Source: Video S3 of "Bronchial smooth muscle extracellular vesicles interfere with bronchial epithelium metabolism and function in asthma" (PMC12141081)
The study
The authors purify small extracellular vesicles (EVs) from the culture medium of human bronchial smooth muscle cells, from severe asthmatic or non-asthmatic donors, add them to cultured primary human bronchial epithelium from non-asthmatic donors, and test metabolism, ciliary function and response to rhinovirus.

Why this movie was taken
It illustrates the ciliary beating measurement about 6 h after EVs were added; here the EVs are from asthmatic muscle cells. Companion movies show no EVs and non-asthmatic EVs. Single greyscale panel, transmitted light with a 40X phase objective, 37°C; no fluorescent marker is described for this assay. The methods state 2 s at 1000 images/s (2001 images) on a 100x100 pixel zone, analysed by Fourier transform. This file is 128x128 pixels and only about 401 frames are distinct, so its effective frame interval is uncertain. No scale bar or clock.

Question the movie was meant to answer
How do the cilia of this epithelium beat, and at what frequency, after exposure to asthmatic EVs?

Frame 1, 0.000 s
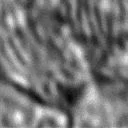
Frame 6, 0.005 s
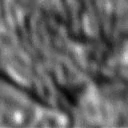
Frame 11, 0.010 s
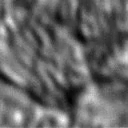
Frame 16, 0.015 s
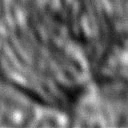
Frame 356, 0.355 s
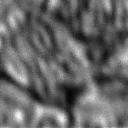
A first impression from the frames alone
The 'fast' cells sit at the sampling limit, so their frequency and the 1.4-fold ratio may be aliased. The background says only about 401 of 2001 frames are distinct. That is roughly one new image per 5 labelled ms, with a sampling limit near 100 labelled Hz. My notes put the fast patches at about 90-102 Hz, right at that limit, and the tuft at 64-70 Hz, only about three distinct images per cycle. Consistent with this, the tuft looks almost fully rearranged between 0.000, 0.005, 0.010 and 0.015 s. The neighbours could therefore beat faster than reported, or their rate could be a folded harmonic of a slower beat. The same factor of five links 2001 to 401 and 68 Hz to a plausible 13-14 Hz, which could mean about 40 truly distinct images per second over 10 s. That is a guess. It weakens my earlier statements that a beat spans 14-15 distinct images and that the mismatch lies only in the clock.

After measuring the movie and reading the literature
Feared five-fold frame repeats are not there
The worry that fast-beating cilia look fast only because the film holds about 401 different images rests on a count that is wrong: all 501 frames checked differ, although whether the fast rates are fully sampled could not be proven without the in-between frames.

What could not be done comes first. I have every fourth frame only, so I could not inspect all 2001 images or compare two sampling steps. The fast rates are therefore not proven to be unfolded.

The first reader feared that the cells around the central ciliary tuft only look faster because the film might contain about 401 distinct images, placing those cells at a limit near 100 labelled Hz. The rate difference itself is there. About half the field, the tuft, beats at 64-70; 5462 of 16384 pixels, above, to the right and over the lower cells, beat at 87-103, and this persists through the movie.

The premise is wrong. Of 500 adjacent kept pairs, 0 look repeated, and the same holds in both companion cilia movies: 0 of 1500 pairs in 3 of 3 movies. A five-fold repeat would have made one pair in five near-identical, as controls show, including one built from the real frames. Thinning 2001 frames to every fifth gives exactly 401, which is very probably where the number arose; that is inference. Shorter holds (2, 3, 4 or irregular) remain possible: one control suggested that holds of three were excluded, a second showed that the test could miss them.

Are the fast rates real fundamentals? They lie at 71-80% of my tested limit of 125. Folding is visible in the data: the tuft's 111 Hz is phase-coupled to its 69 Hz beat as a folded second harmonic should be, and the 100 Hz patch's 50 Hz power fits a folded harmonic better than a slower beat. Half-frequency power is small in the 89 and 93 patches. Against this, the 89 patch (1078 px) also shows coupling that would fit a folded harmonic of 80.6, and weaker positive slower-beat tests occur at 100 and 93. Filter leakage may explain the first; I have not tested it. A true rate of 150-161 would look the same in my copy, and only agreement with the first reader's notes, whose sampling is unknown, speaks against it.

The clock is unresolved. The paper reports 14.57 Hz on average and about 4-16 Hz at 24 h, well below 69. A five-fold slow-down would fit the tuft but not the fast patches, and the 401 count is no evidence for it. A clock error leaves the ratio of neighbours unchanged.

The paper gives one frequency per culture and, in the passages read, nothing on sampling artefacts. Frame-rate limits (PMC9178357) and frequency maps (PMC10394421; PMC3607980) are established. What remains is a corrected frame count of low interest: no support for the aliasing claim as argued, and a probable but unproven ratio of 1.3-1.45.

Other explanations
1. Fast patches truly 150-161, folded by my step of 4 (or by holds of four in the file). For: 2.5-2.8 samples per cycle; not excluded by my data alone. Against: agreement with the reader's separately obtained values; it needs a roughly 2.2-fold neighbour ratio. About 7%.

2. Fast patches are a direct or folded harmonic of a slower beat. For: items (c)-(e), strongest in the 89 patch (folded 2x80.6, 168 of 1078 px). Against: little power at the candidate fundamentals in most pixels (89: 3 of 1078 px at 44.4; 93: 91 of 2682 at 46.7, 165 of 2682 at 78.3; 100: 150 of 1203 at 50, 33 of 1203 at 75); folded 2x78.5 and 2x75 tests negative (p=0.26, 0.66). About 6% for 93 and 100, 15% for 89.

3. True five-fold repeat, or the reader's 40 images/s over 10 s (about 401 images). Contradicted: at least 501 distinct images. Under 3%.

4. Clock error. A five-fold slow-down would give tuft 13.8 Hz, patches 18-20 Hz. The tuft fits Fig 5A, the patches exceed all its dots, and mmc3 would be 21 Hz. Factor not measured; it does not change the ratio. Probably some clock error, since 69 Hz conflicts with the paper's 14.57 Hz.

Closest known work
PMC9178357 (opened): nearest. Downsampled cilia movies; finds the Nyquist rule unreliable and advises 3-4 images per beat (at least 150 fps). Same concern. It used known camera rates; here the rate is uncertain. By its rule my every-4th copy under-samples the fast patches.
PMC3607980 ciliaFA (opened): regional Fourier beat rates with colour map; valid from 120 fps.
PMC10394421 (opened): per-pixel frequency maps and within-field spread in airway cultures, the same kind of patchiness.
Left as new: only the correction of this file's 401 count.

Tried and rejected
Hashing alone (501 of 501 unique) is weak under lossy coding, so difference size, a quiet-pixel noise bound and hold controls were added. The hold-3 exclusion from the sinusoid control was withdrawn after the real-frame control failed to detect it. Frames between kept ones: unavailable. Period tests, every-8th undersampling, subharmonic search and phase coupling with time-shift nulls. By eye the supplied panels match nearest kept frames (0.015 s like frame 17, 0.685 s like 685, 1.350 s like 1353), so their large step-to-step changes are partly thinning. Side note: mmc3 (non-asthmatic) has a faster main peak (107) than the asthmatic movie (69), opposite to the Fig 5A means; one movie each, not interpretable.

